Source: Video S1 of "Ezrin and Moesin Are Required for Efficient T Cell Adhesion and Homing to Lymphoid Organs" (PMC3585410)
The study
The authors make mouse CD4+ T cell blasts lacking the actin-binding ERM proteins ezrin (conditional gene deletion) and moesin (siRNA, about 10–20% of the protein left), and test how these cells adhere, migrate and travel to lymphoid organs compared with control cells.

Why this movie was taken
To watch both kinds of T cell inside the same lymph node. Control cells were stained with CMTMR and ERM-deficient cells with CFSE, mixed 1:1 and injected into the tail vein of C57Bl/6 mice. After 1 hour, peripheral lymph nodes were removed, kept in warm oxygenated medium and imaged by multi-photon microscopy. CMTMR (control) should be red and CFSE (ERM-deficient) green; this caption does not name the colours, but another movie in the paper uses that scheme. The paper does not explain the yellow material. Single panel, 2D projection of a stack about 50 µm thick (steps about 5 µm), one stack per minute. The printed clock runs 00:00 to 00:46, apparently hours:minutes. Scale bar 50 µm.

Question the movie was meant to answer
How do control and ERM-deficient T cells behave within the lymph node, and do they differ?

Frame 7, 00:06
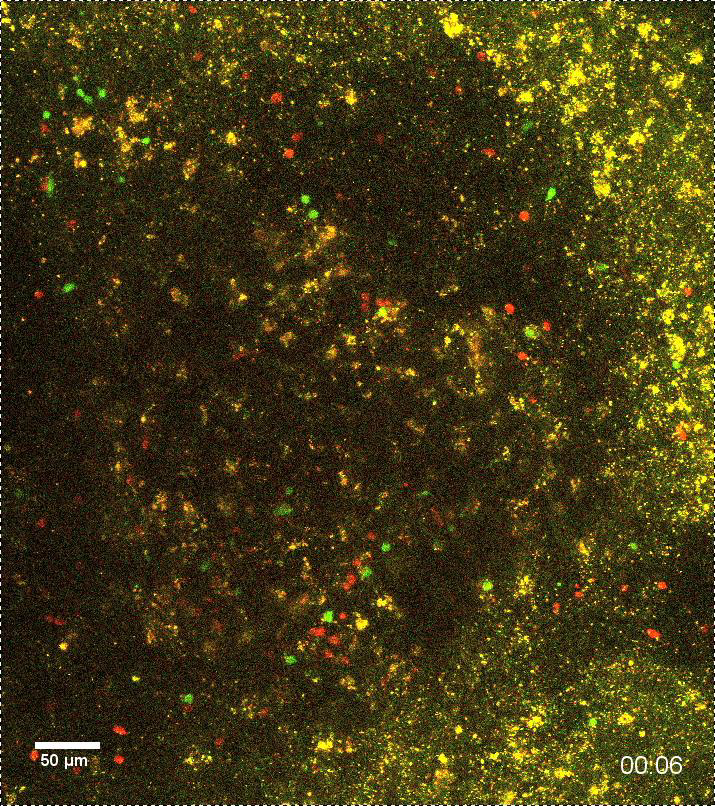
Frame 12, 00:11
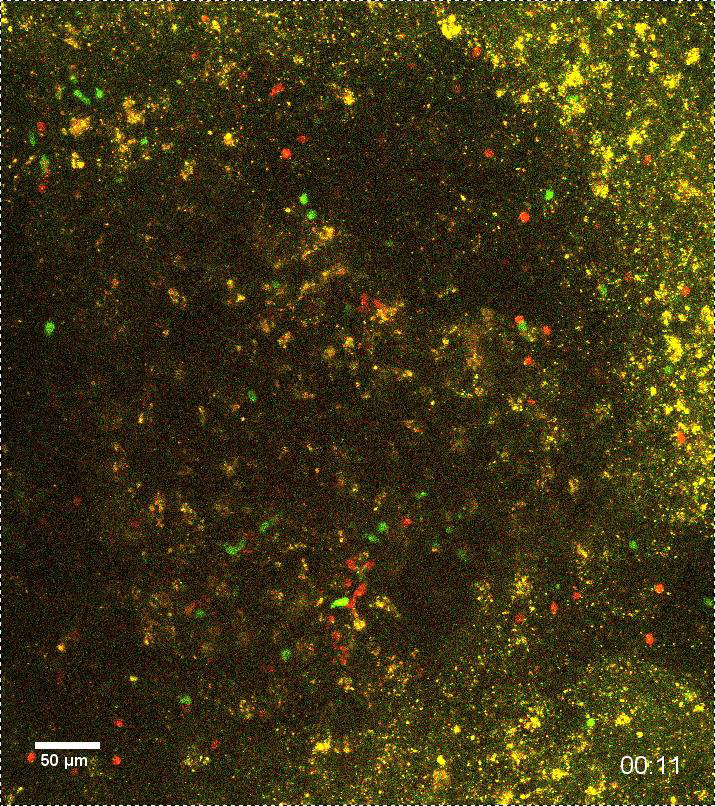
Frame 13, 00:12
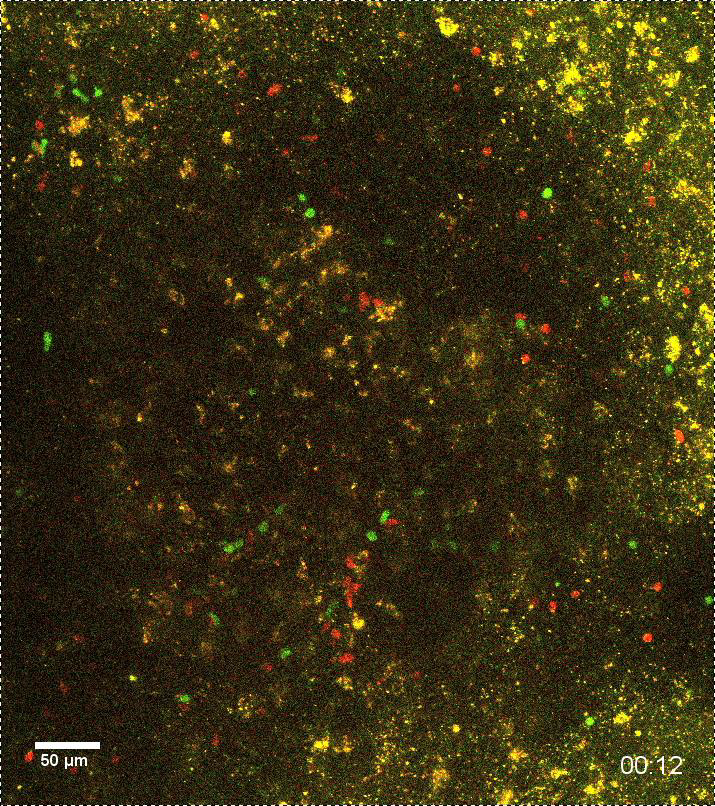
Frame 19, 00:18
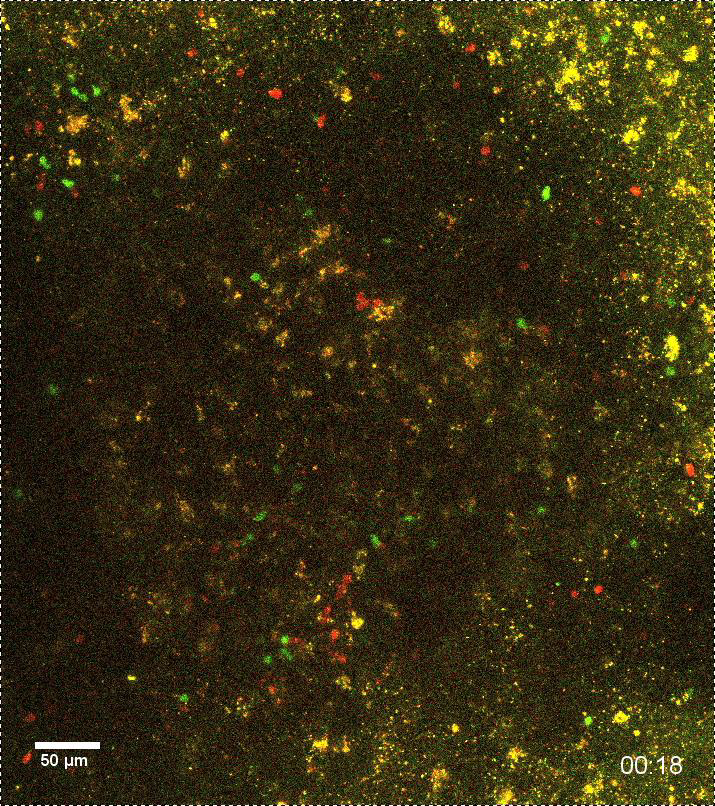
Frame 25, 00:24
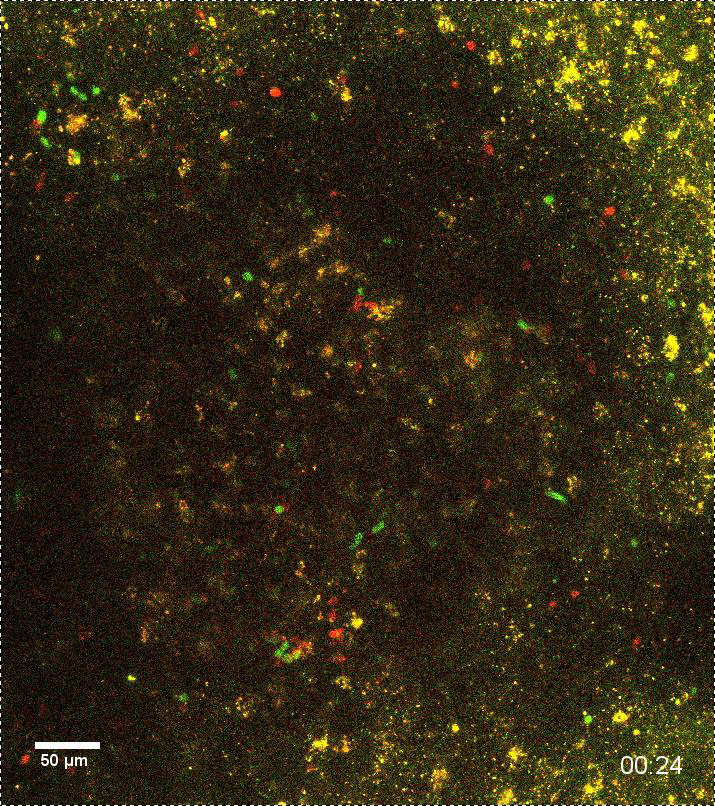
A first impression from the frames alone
ERM-deficient cells shuttle along one bounded track and turn at the same outer point at near-regular intervals. Seen: fast elongated ERM-deficient cells run out and back along one line and turn at the same outer place at about 00:08, 00:18, 00:30 and 00:41, so successive turns are about 10-12 min apart. Runs reach roughly 14-17 µm/min, while two control cells on the same file stay nearly parked. Known: stromal fibres and perivascular channels guide T cells in nodes, and an explant has no blood flow. Inference: this could be a dead-end perivascular channel or vessel lumen, or one cell patrolling a retaining niche. Loss of ERM might affect exit from such a space or commitment to one direction. Overlaps leave open a relay of cells, and four turns are too few to establish a true rhythm.

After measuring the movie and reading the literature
Two T cell types share one lymph-node corridor
In one lymph-node explant, T cells with and without ezrin and moesin crowd along the same narrow corridor, some parked and some running, but the reported rhythmic turning of ERM-deficient cells at one fixed point was not found.

The reader saw ERM-deficient T cells shuttling along one line in a lymph-node explant, turning at the same place every 10-12 minutes. What decides the cause, labelled vessels and depth, is not available, and no other movie shows a node. In the pixels, the line is real; of the four reported turns, one is a reversal of a single followed cell.

After drift correction, the green (ERM-deficient) and red (control) signals fill the same oblique corridor, about 150-190 µm long. Some cells of each type sit still: green ones near each end for 20 minutes or more, a red one in the middle. Others run. About 30% of minute-to-minute steps exceed 6 µm in both colours, so control cells are not simply parked.

One green cell runs from 84 to 120 µm, turns at 00:09, and returns to about 50 µm by frame 18, at up to about 17 µm/min. Around 00:08 another green cell reaches a parked one and one of them carries on outward. At 00:18 three green cells share the lower end. Near 00:29 a cell appears after a jump too long to link, and at about 00:40 one sits still and is then lost. Automatic reversals lie at 120, 169, 69 and 11 µm. Green signal near 115-123 µm on three occasions leaves a favoured spot possible, but not one shuttling cell.

Turning is not shown to depend on ERM loss: inside the corridor, green cells reverse in 5 of 17 windows and red in 11 of 30 (p = 0.75). Pooled, reversals are commoner inside than outside (track permutation p = 0.024 at a 20 µm radius; p = 0.092 at 12 µm). That excess comes from control cells (8 of 10 tracks inside, 4 of 15 outside, p = 0.015); for ERM-deficient cells it is not significant (3 of 6 versus 9 of 28, p = 0.64). It weakens for isolated control cells at 20 µm (p = 0.19), though not at 24 µm (p = 0.006), so identity swaps may contribute.

A stromal or vascular track, perhaps a high endothelial venule, would explain the corridor; this is inference. Intravital work shows T cells crawling 50-350 µm in the perivascular channel. A dead end is unlikely: cells pass both ends, although one green cell turned at the lower one.

The source paper does not mention the corridor. Its pooled tracks show equal migration. What remains is modest: in this corridor, ERM-deficient cells crawl among control cells.

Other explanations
1. One ERM-deficient cell or type turning rhythmically at a fixed point. For: one true out-and-back; green seen near 115-123 µm three times. Against: 3 of 4 turns not attributable to one cell, reversals scattered from 11 to 169 µm. About 0.05.
2. ERM loss changes exit or commitment to a direction. For: the best-followed reversing cell is green. Against: within the corridor, green reverses in 5/17 windows and red in 11/30 (p = 0.75, 20 µm; 0.38-0.75 across four radii); only controls show an excess over the rest of the node. With 6 green tracks, an effect in either direction is not excluded. About 0.05.
3. Lymphatic sinus or plain reticular-fibre track rather than a venule. Same geometry; not distinguishable here. About 0.45 together.
4. Dead-end channel. For: green cells park near both ends, and one green track turns at the lower end (28, 25, 18, 11, 24, 30 µm, frames 41-46). Against: green cells continue past the upper end (to 188 µm) and a red track runs off the lower end (31, 20, 16, 6, 0 µm, frames 1-5). About 0.05.
5. Drift or focus as the cause of the 00:09 reversal. Against: parked cells in the corridor stay within a few µm meanwhile. About 0.01. Fading and loss from the stack can explain part of the late emptying.

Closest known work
Nearest: PMC9715433 (Choe et al. 2021; passages opened). T and B cells crawl in the perivascular channel of high endothelial venules, more than half for 50-350 µm, and leave at hot spots. It cites Boscacci et al. (not opened) for perivascular trapping with low directional persistence. Same: long crawling in a narrow track soon after transfer. Differs: labelled vessels, living mouse, no ERM loss; no rhythmic turning in the passages read.
PMC2933709 (passages opened): monkey node reticular network as a migration pathway; ultrastructure, no cell tracking.
PMC7237890 (seen only in search): perivascular pathways in spleen, unidirectional.
PMC3585410 (source, opened): equal migration of both types.
Left as new: only that ERM-deficient and control cells use the same unlabelled corridor in one explant.

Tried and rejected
Fixed turning point at either end: kymograph, corridor positions and linked tracks do not give four turns. Regular 10-12 min interval: not found. ERM specificity: no green-red difference at four radii. My first claim that both cell types double back more inside the corridor: withdrawn for ERM-deficient cells after testing each colour by track. The 12 µm radius misses the visible 00:09 turn, so it fails the positive control, but its non-significant results are reported. A check stopped on a script error and was rerun as a check.

